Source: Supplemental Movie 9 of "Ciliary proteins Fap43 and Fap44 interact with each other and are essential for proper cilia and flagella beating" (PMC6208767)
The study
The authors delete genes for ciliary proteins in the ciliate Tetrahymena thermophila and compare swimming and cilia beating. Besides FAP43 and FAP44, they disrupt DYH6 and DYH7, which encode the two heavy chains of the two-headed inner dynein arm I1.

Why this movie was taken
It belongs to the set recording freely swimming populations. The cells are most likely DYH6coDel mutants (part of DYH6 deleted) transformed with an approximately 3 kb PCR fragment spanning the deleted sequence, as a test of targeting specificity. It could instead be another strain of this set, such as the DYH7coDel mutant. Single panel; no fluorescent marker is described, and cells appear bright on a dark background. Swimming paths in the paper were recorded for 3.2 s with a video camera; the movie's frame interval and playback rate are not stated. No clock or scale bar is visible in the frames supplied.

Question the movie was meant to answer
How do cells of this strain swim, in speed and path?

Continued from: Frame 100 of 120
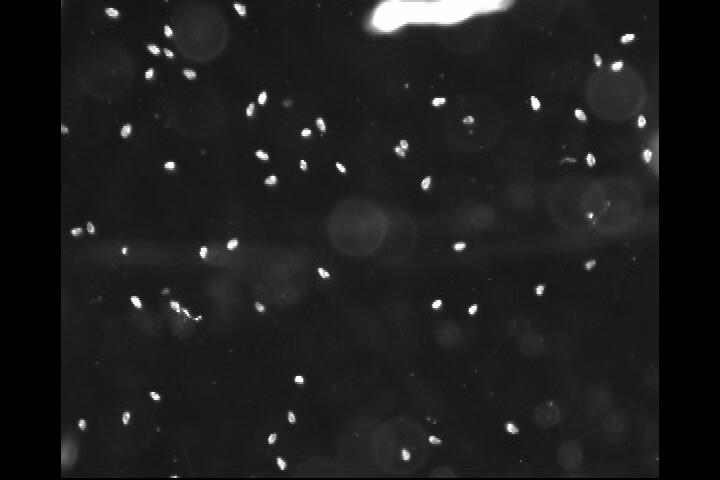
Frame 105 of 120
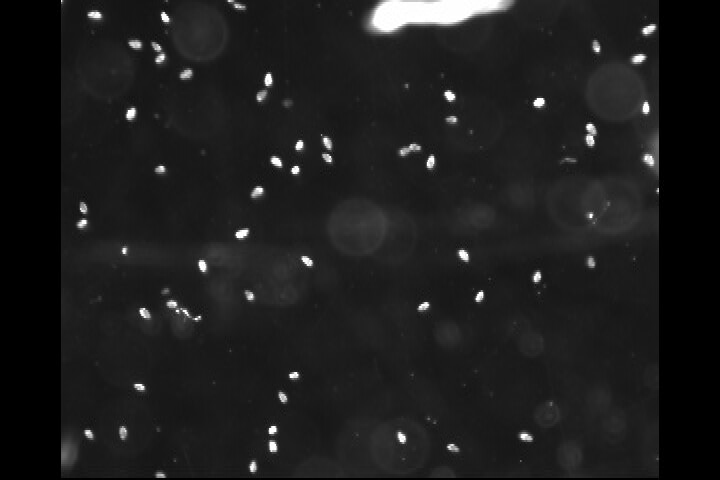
The cells keep their cilia in forward beat, and typical swimmers gain about one to one and a half body lengths, so the pace still shows no decline. The angled outline above the central halo stretches into two lobes as the right-hand cell edges away and its partner hardly moves. Neither backs up, but they have not clearly parted, so contact remains possible. To its upper left, two cells travel up in close file at similar speed. Shared heading could be chance, or the leader's flow may slightly affect the follower.

Two fresh head-on meetings have just brought ends together: one pair left of the central halo, the other near the right edge. All four approach without obvious slowing; reversal would become visible next if either meeting is a firm frontal bump.

The slow cell left by the upper-left chain swings its axis again with little travel, so its repeated turning fits steep helical swimming or unequal ciliary force. The debris-associated cell also only shifts slightly, consistent with adhesion.

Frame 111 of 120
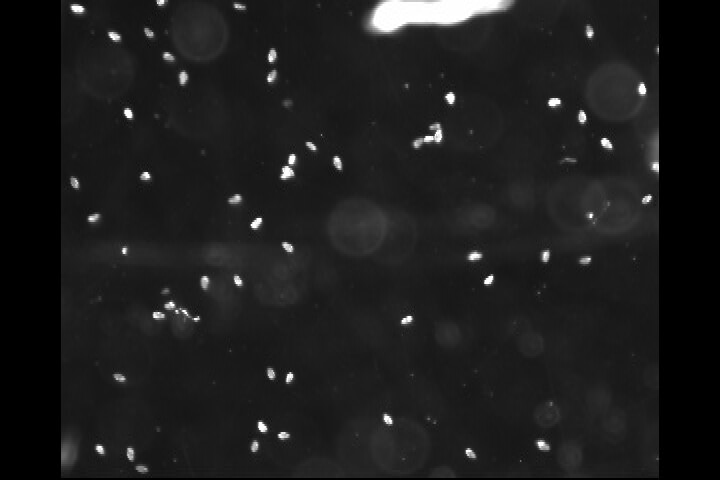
The cells keep their cilia in forward beat, and free swimmers gain about one and a half body lengths, so the pace is unchanged. Both fresh head-on meetings resolve as crossings: left of the central halo and near the right edge, the partners overlap side by side, then separate on roughly their original headings without backing up. This points to depth separation or a glancing brush, too weak to trigger calcium-driven reversal.

The angled pair above the halo now advances as a unit, both lobes shifting about one body length up and right with little change in spacing. Attachment is therefore more plausible than chance overlap, although two cells swimming in close file would look similar. A fast cell coming up from below meets the pair's leading end and keeps rising without recoil, while a dimmer cell joins from above.

Farther left, two cells merge into one compact outline and a third closes on it, with contact still undecided. The close-file pair continues upward at similar speed.

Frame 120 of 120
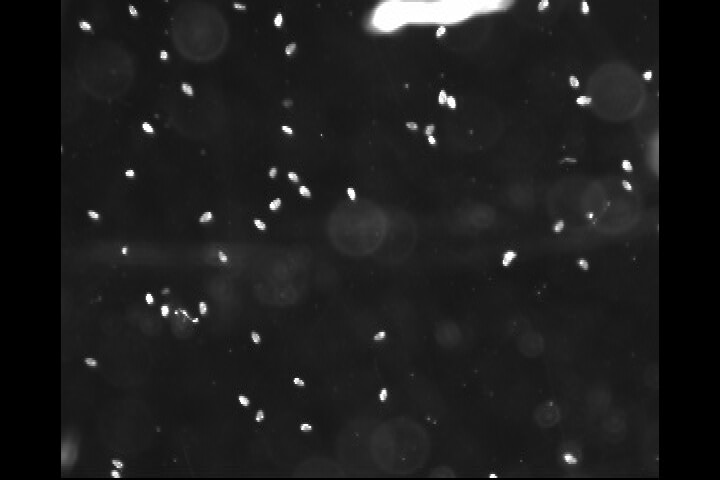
The cells end the movie as they began, with cilia in sustained forward beat: typical swimmers gain two to three body lengths, so the pace is unchanged. The compact group left of the halo opens into three cells. Two head down and right in file and the dim one edges left, none backing up, so it was an overlap. The close-file pair at the top diverges as the follower veers right, so its shared heading was probably chance.

The fast cell above the halo continues upward. The slow group it left loosens into three, one drifting left, but identities blur in the overlap, so my suggestion of attachment is not confirmed. One debris-side cell swims off while another barely shifts. Right of centre, two cells merge, their outcome unseen. The cell at the right is still spinning counterclockwise, having made between three and four turns in all.

Across the movie sustained backward swimming never appeared, but several lone cells stopped and turned sharply, and one retreated about half a length, so brief reversals cannot be excluded. If the 120 frames span the paper's 3.2 s, which is unverified, the pace is roughly nine lengths per second. Without timing and controls, neither I1 loss nor rescue can be judged.

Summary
*Tetrahymena* swims by beating hundreds of cilia. Dyneins slide microtubules within each cilium, and oblique power strokes usually drive the cell along a helical path. In frames 1–16, neighbours travel in different directions, mainly along their own long axes, so the cells propel themselves rather than ride a current. Typical free swimmers cover about a quarter of a body length per frame through frame 120, without slowing. Most paths are nearly straight or gently curved, and swimmers rock about once every 10–11 frames, which fits helical swimming, although rotation of the body is unresolved.

Some lone cells instead stop and turn sharply: at least six in frames 6–14, one near the bright object at 60–64, and three around the central halo at 85–100. One cell at the right spins counterclockwise almost in place throughout, and some linger at the debris. Most close encounters resolve as crossings: the head-on pair lower right meets at frames 49–55 and separates by 60, and two more pairs cross in frames 105–111. Sustained backward swimming never appears. Frame times are unknown, so I can place these events only by frame number.

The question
The movie answers partly. Most cells swim forward steadily (frames 1–44 and 111–120), so this strain has working, coordinated cilia. About four fifths of tracked cell segments show clear travel. If 120 frames span 3.2 s, the pace is roughly nine lengths per second, or about 300–350 µm/s for a 35 µm cell [PMC4719566]; wild type measured elsewhere swam at 407 µm/s [PMC9776847]. The rocking period would then be about 0.28 s, close to the 0.26 s per turn of a reported wild-type cell (24 radians per second) [PMC8531007], which makes that duration plausible but does not prove it. Cells swimming partly along the viewing axis would appear too slow.

Among three other swimming films of this paper, whose strains I cannot identify, one population covers only about a third as far per frame and two are comparably fast. This population therefore belongs with the fast ones, if frame rates match. The movie does not show whether DYH6 was repaired or I1 is missing: strain identity is uncertain and no labelled control is available.

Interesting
1. *A steady spin, and a turner that recovers.* The cell at the right makes between three and four counterclockwise turns, one per roughly 32 frames, with little travel. Its brightness hardly changes, so a long swim along the viewing axis is unlikely; unequal thrust or a pivot on an attachment is more probable. Another slow turner, below right of the halo, swims off at full speed from about frame 55, so slow turning can be temporary. High-speed imaging of cilia, plus gently dislodging the spinner, would separate the causes.

2. *Uneven performance.* Fast and slow cells coexist (frames 16 and 60). If these are transformants, the macronucleus could carry mixed DYH6 copies that assort among descendants. This is a guess; the recovered turner shows that a passing state may suffice, as may orientation or adhesion. Three-dimensional tracking of clonal lines, followed by DYH6 genotyping, would test it.

3. *Sharp turns without a bump.* Head-on crossings show no backing up (frames 55–60 and 105–111), probably because cells lie at different depths. Yet lone cells halt and turn, and one retreats about half a length (frames 92–97). Brief calcium-driven reversals could explain this, but so could pivoting through the viewing axis. Such turns were more frequent per cell here than in the other two fast films. Cells in a shallow chamber could be filmed at higher speed, alongside wild type, while calcium and ciliary beat are recorded.

